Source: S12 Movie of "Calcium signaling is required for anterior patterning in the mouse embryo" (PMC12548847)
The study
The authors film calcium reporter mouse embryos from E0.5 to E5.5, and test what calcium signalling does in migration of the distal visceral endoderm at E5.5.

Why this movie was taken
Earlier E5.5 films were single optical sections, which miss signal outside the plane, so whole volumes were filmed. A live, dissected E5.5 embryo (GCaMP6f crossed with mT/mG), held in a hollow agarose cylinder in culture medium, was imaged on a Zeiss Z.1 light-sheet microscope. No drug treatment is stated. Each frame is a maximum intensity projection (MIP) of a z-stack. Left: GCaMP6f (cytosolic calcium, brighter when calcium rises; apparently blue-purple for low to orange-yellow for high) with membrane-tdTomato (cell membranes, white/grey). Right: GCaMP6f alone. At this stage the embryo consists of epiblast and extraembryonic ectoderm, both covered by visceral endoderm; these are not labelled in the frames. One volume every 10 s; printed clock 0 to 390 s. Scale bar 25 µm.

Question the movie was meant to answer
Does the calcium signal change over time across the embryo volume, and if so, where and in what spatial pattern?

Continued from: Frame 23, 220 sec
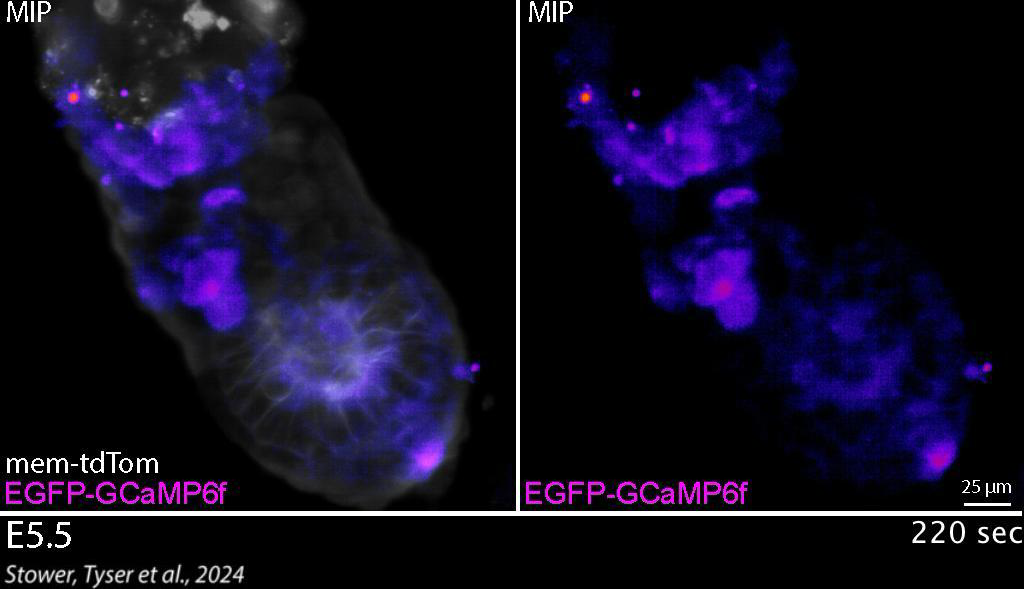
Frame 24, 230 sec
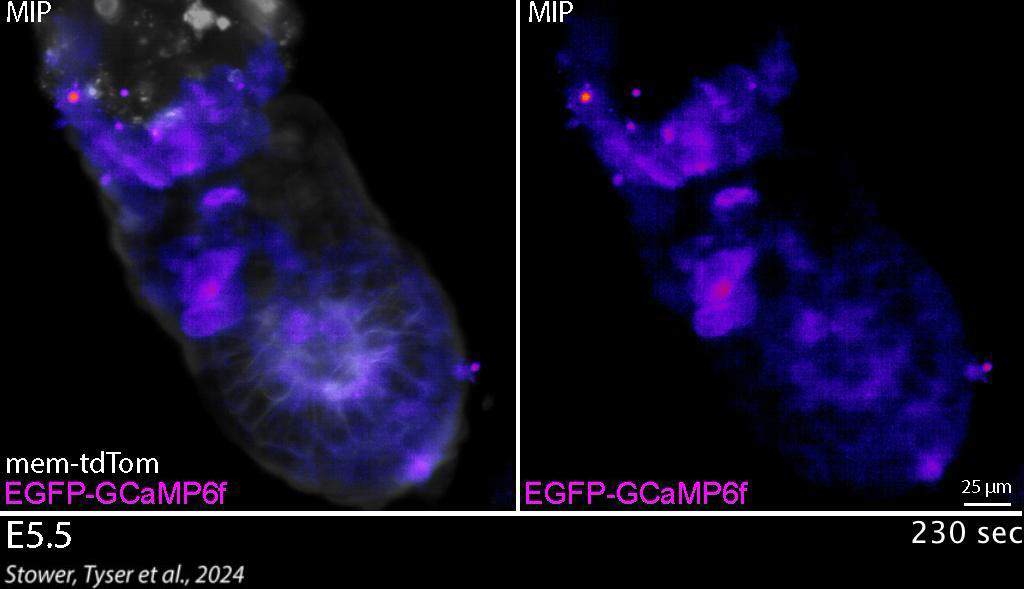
Calcium activity in the flank group is passing between neighbouring cells rather than rising or falling as one unit. The lobe on the epiblast side dims, and a rounded lobe about 10 µm nearer the embryo's margin brightens with a distinct edge of its own, probably a separate cell. The weak signals toward the margin fade, while the brightest spot stays near its place, so some cells sustain release or entry as others clear calcium. Local gap-junction passage would fit this turnover, but overlapping cells firing independently would too. The group has not visibly extended much further distally.

The compact area near the distal tip has lost about a third of its GCaMP6f signal within 10 s of its peak, another brief transient. A spot roughly 17 µm wide brightens over the proximal epiblast, across dim tissue from the flank group, and rises far more than the slight, even brightening around it. It lies within about 5 µm of the spot that lit at 80 s, so the same cell, in the epiblast or the overlying visceral endoderm, has probably fired again after 150 s.

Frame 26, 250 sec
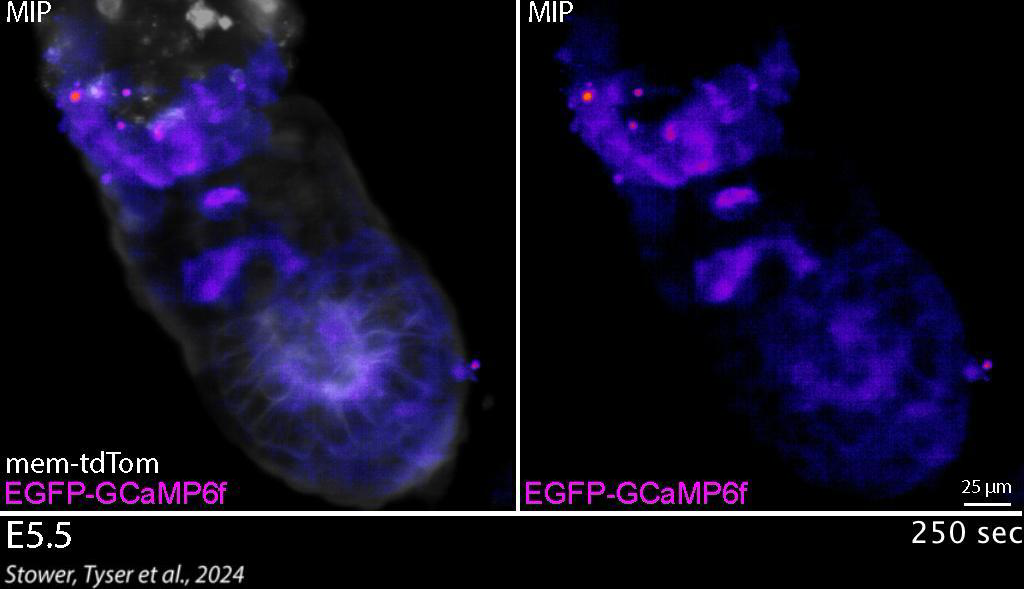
Calcium activity in the flank group is shifting from its distal cells toward the proximal edge of the epiblast. The rounded distal lobe clears completely by 240 s, in one interval and along a sharp boundary, supporting the idea that it was a separate cell. The adjoining elongated area keeps its signal, though its peak weakens. Meanwhile a faint patch on the epiblast side brightens and joins this area through an arched band. The whole active region spans about 65 µm, so several cells are probably involved. Gap-junction passage of IP3 or calcium could recruit them, but the patch was faintly visible before the link formed, so direction is uncertain. The arch skirts a dark area about 15 µm wide, perhaps a non-responding cell or a nucleus lacking the reporter.

Near the distal tip the bright spot at 240 s lies about 13 µm further proximally along the margin, at the site that lit at 30 and 130 s, and clears by 250 s. This is the third time this neighbour has followed the first distal cell, 20 to 30 s later, so a local relay or a shared rhythm between them is possible. The proximal epiblast spot fades by 240 s.

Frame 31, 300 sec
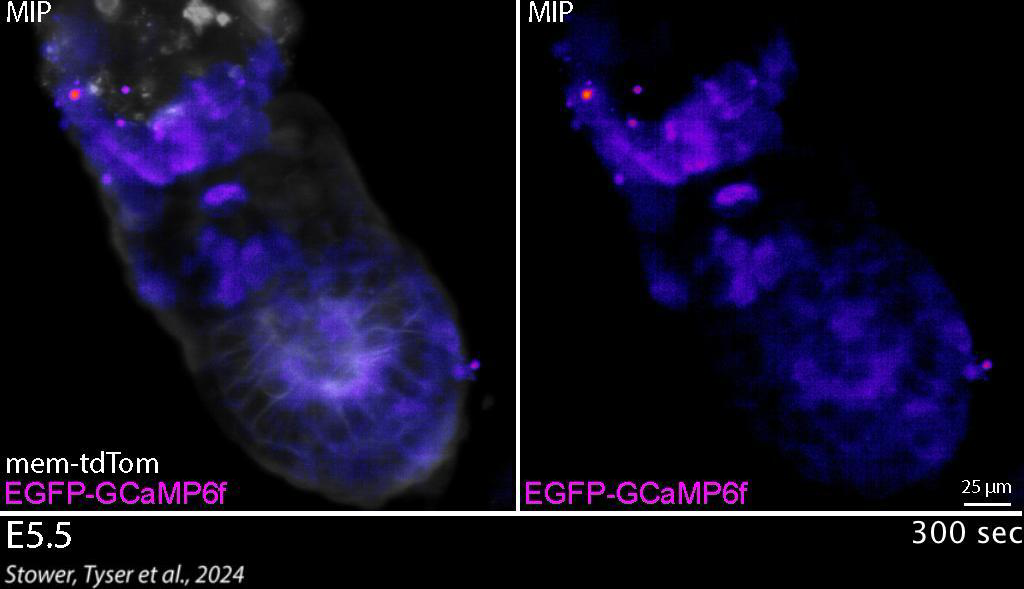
A cell at the proximal edge of the embryonic region, across from the flank group, has fired and cleared a calcium transient, becoming one of the brightest areas in the embryo at 260 s, nearly back to background by 270 s and no longer distinct at 280 s. It lies within a micrometre or so of the tapering area that fired at 100 s, so one cell is probably firing repeatedly, about 160 s apart. Neither burst visibly recruits a neighbour. At 260 s the curved band on the proximal margin also flickers weakly, about 90 s after it last lit.

The flank group changes far more slowly, moving inward rather than simply fading. Its margin-facing side declines steadily, a part about 10 µm nearer the epiblast rises to a peak at about 280 s, and the dark area under the arch fills between 270 and 300 s, so that was probably a late-responding or overlapping cell rather than a nucleus. By 300 s the arch has broken into lobes. Staggered firing of several cells would explain the slow change.

At 300 s a rounded patch lights at the embryo's margin, across some 20 µm of dim tissue. It is the site that fired at 60 and 220 s, so an independent, repeating cell seems likelier than spread from the group. The persistent cell stays bright throughout.

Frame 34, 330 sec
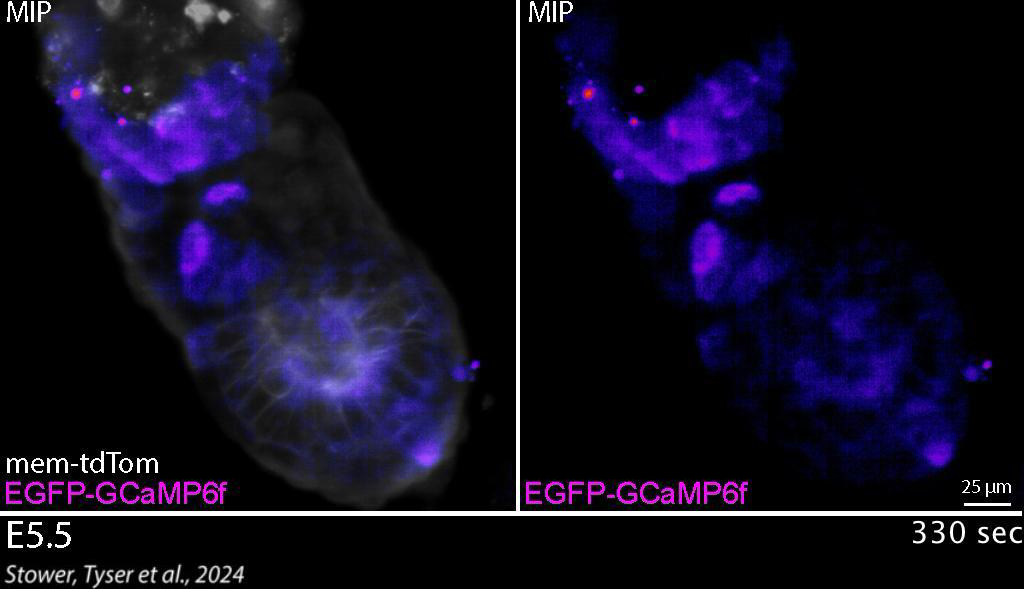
Calcium activity in the flank group has moved toward the embryo's margin through a stepwise handover. As the lobes on the epiblast side fade, a dim area beside them appears at 310 s, strengthens at 320 s and by 330 s becomes a sharply bounded oval about 30 to 40 µm long, probably one large flat cell or two neighbours. Its 20 to 30 s rise is slower than most transients here, suggesting building release or entry. The contact between the two areas would suit gap-junction passage of IP3 or calcium. The marginal patch lit at 300 s fades as the oval begins to rise, so it is another possible source.

At 330 s a faint patch appears distal to the oval, about 20 µm nearer the margin than the strip lit at 160 s, with dim tissue between it and the oval.

A compact cell at the distal margin fires by 320 s and brightens further, at the site bright at 0, 100 and 220 s. Its return after about 100 s again supports one cell firing repeatedly, with no visible link to the flank. Signal steps down evenly across the embryo at 330 s, probably for optical reasons, so a general increase cannot explain these rises.

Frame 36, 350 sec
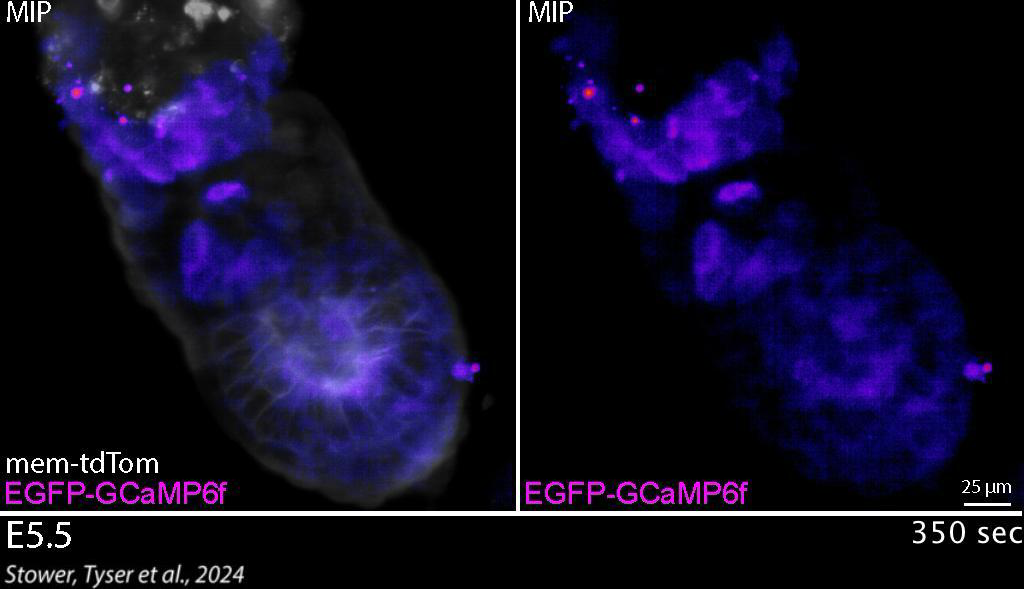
Calcium activity in the flank group is shifting back toward the epiblast. The oval cell holds its GCaMP6f signal at 340 s, then dims clearly along its whole length by 350 s. Over that last interval the adjoining area on the epiblast side, which had been fading, brightens modestly, and a faint rounded patch appears proximal to it. The return could reflect IP3 or calcium passing back through gap junctions, or cells on each side refilling their stores and firing on their own cycles. Background signal across the embryo steps up evenly at 340 s but does not change between 340 and 350 s, so neither the oval's decline nor its neighbour's rise in that interval is a general effect.

The compact distal-margin cell loses almost all its signal by 340 s, another brief transient with no visible recruitment. The faint patch distal to the oval also clears by 340 s while the oval is still bright, giving no support to onward relay down that flank.

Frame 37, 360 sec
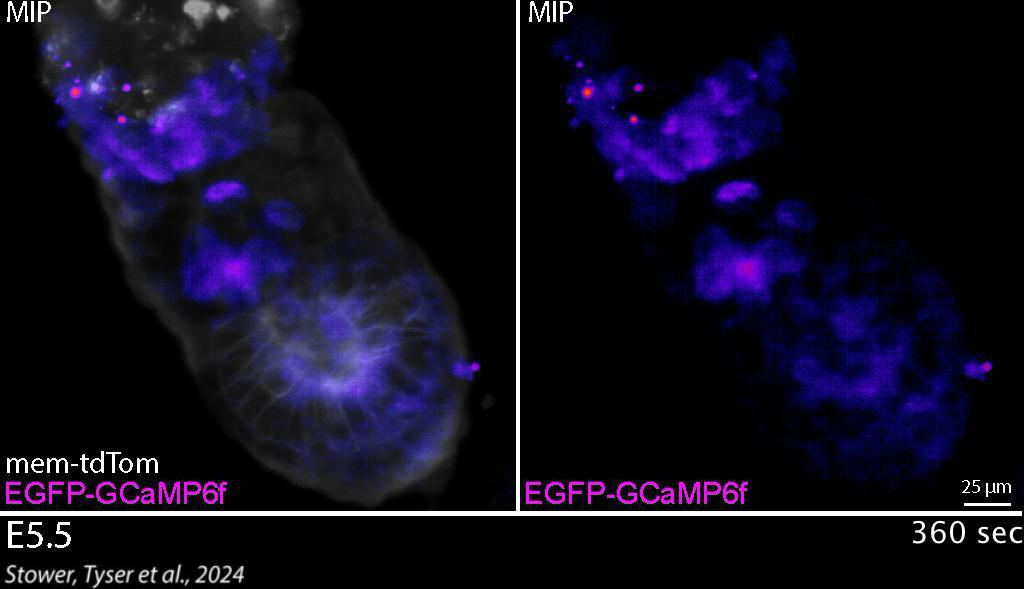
Calcium activity in the flank group is now concentrating where the oval cell meets the area on its epiblast side. A focus of GCaMP6f about 15 µm wide rises sharply there within 10 s, while the oval's proximal part dims further. The outer wing toward the epiblast falls no more than the whole embryo does in this interval, so it probably keeps its calcium but does not join the new rise. Because the projection shows the brightest layer rather than adding layers, simple overlap is unlikely to produce the peak; a cell there has probably begun new release or entry. IP3 or calcium from the oval through gap junctions could have triggered it, as could its own cycle after store refilling.

The faint proximal patch is now a distinct rounded area about 12 to 15 µm wide, probably a separate cell. Mostly dim tissue separates it from the focus, so relay is uncertain. Signal steps down evenly across the embryo meanwhile, so a general increase cannot explain either rise.

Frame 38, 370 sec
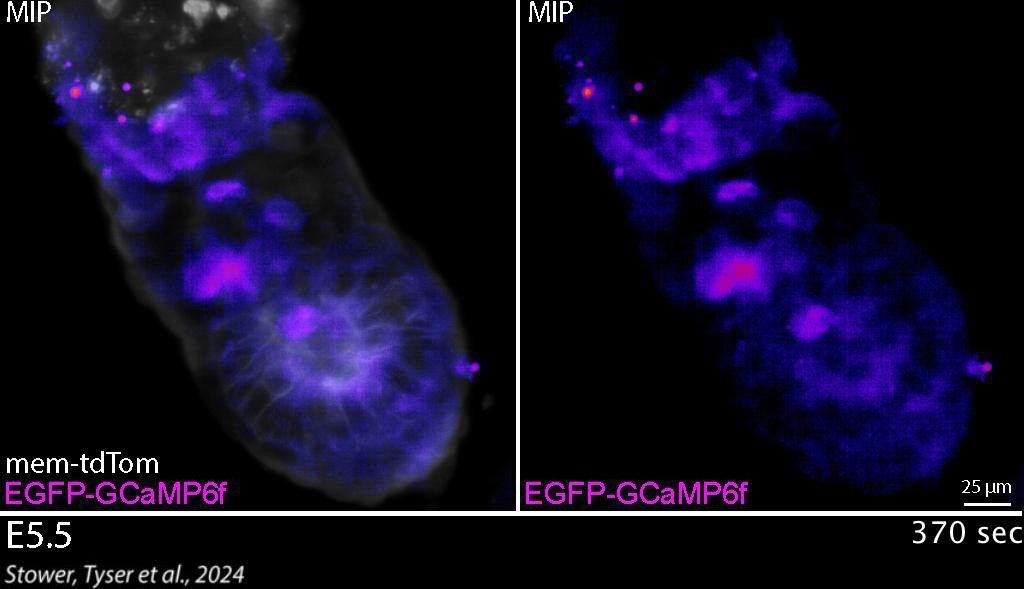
Calcium activity has spread from the contact-zone focus back toward the embryo's margin. The focus stays bright while strong GCaMP6f signal extends about 15 µm into the distal part of the oval area, which had been dimming at 350 s. The oval's renewed rise so soon suggests its stores were not exhausted. IP3 or calcium could have re-entered through gap junctions, or a wave could be crossing one cell. The wing toward the epiblast barely changes, so the response is directional.

A compact cell, about 18 µm wide, fires over the proximal epiblast, at the spot that lit at 80 and 230 s. Its third firing, at intervals of 140 to 150 s, suggests one cell with its own cycle, in the epiblast or the overlying visceral endoderm. Some 15 µm of dim tissue separates it from the edge of the flank group, which also favours independent firing.

At the proximal margin across from the flank group, a curved band about 25 µm long lights, much as at 70 s, 170 s and more weakly 260 s, so this cell repeats about every 100 s. Signal steps up evenly across the embryo, probably for optical reasons, but these local rises are much larger. The rounded proximal patch persists without visibly joining the group.

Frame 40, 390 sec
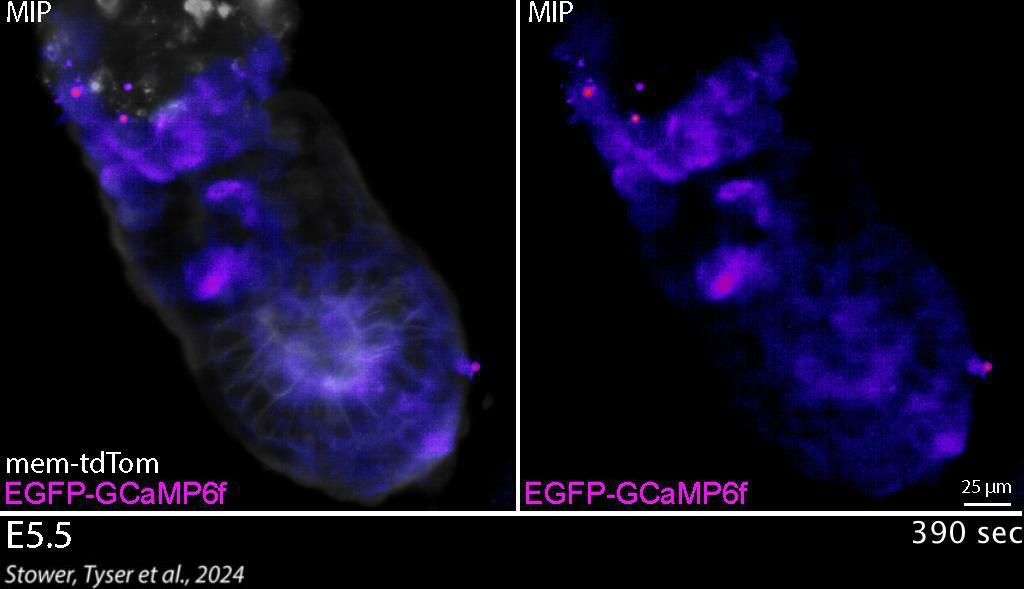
Calcium activity in the flank group probably reached the embryo's margin briefly and is now contracting. At 380 s a marginal patch about 20 µm wide lights beside the still-bright oval, then clears by 390 s, as the oval's peak narrows to its distal, margin-facing part. A short gap-junction relay would fit, but this site also fired at 60, 220 and 300 s, so a cell firing on its own rhythm is at least as likely.

The rounded proximal patch fades as a short arm reappears beside the persistent cell and links the two. Arms have lit here repeatedly, but this time the patch came first, so the persistent cell is not consistently the source.

The curved band clears by 380 s and the proximal epiblast cell mostly so, reaching background by 390 s. Near the distal tip a spot lights at 380 s at or beside the site that fired at 320 to 330 s, and by 390 s signal has moved about 18 µm proximally along the margin, to the neighbour last bright at 240 s. That handover has now been seen several times. Across the volume, the movie shows asynchronous transients that recur at the same sites, with possible local relays, but no embryo-wide wave.

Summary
Cells of the E5.5 embryo raise cytosolic calcium in local, asynchronous transients that recur at the same places. Release from the endoplasmic reticulum, then pumping back, probably drives them, though calcium entry is possible. Many last under 20 s: several separate cells fire at 40 s and most clear by 50 s. Others last longer, such as the proximal-edge cell bright from 20 s to about 50 s.

Several sites repeat roughly every 1.5 to 2.5 min, out of step with one another. A curved band on the proximal margin lights at 70, 170, 260 (weakly) and 370 s; a flank-margin patch at 60, 220, 300 and 380 s, with an overlapping patch at 140–150 s; a spot over the proximal epiblast at 80, 230 and 370 s; a cell across from the flank at 100 and 260 s; and one site near the distal tip at 0, 100, 220 and 320–330 s.

The flank group between the persistently bright cell and the proximal epiblast behaves differently. It lights at 0–30 s, 40–100 s and 130–180 s, then almost continuously from 190 s, shifting among probable neighbours until 390 s. Marginal and distal responders are probably visceral endoderm; the flank group may be extraembryonic ectoderm. Even, embryo-wide steps in signal are probably optical, so the epiblast as a whole shows no clear calcium change.

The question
The movie answers partly. Calcium signal clearly changes over time: cells dark in one volume are bright in the next, as at 20, 40, 100 and 220 s, while the tissue around them does not follow. The changes are scattered and out of step, with recurring sites and no embryo-wide wave. Other E5.5 embryos filmed in this study did show calcium waves through the epiblast, so their absence here holds for this embryo and these 390 s.

Local multicellular spread is suggested at 130–140, 220–250, 310–330 and 360–390 s. It is not proved, because projection merges depths and 10 s sampling could miss fast waves. Cell layer, distal visceral endoderm identity and future anterior side are unmarked. The movie cannot show what the signals do in migration.

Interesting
1. Flank cells near the embryonic–extraembryonic border stay active far longer, as a group, than cells elsewhere. In a single-section film of another embryo from this study, extraembryonic ectoderm cells lit together as an irregular cluster for about 35 s, some 150 s apart, while a visceral endoderm cell at the embryo's edge fired for 10–15 s about once a minute. The flank group may therefore be extraembryonic ectoderm beneath the visceral endoderm, though local stimulation or dissection stress is possible. Layer and coupling are only moderately likely. Depth-resolved volumes, gap-junction block and uncaging IP3 in one cell would test this.

2. Near the distal tip, one site fires about every 100–120 s up to 330 s, and a neighbour about 13 µm away follows 20–30 s later at 30, 130 and 240 s; after 330 s it does not, but at 380–390 s a similar handover takes 10 s. This could be a slow local relay or two loosely coupled rhythms set by store refilling. I am fairly confident of recurrence, less of coupling, not of cell identity. A red nuclear marker for distal visceral endoderm, faster sampling, and gap-junction, IP3-receptor or SERCA inhibitors would help.

3. One cell below the proximal tissue stays bright throughout, though it loses about a third of its signal after 10 s, part of which is probably bleaching, and arms beside it light repeatedly. It may hold high calcium, express more reporter or be damaged; the order of signals does not consistently make it a source. Confidence is low. A ratiometric calcium reporter, a viability dye and laser ablation of this cell could separate these.

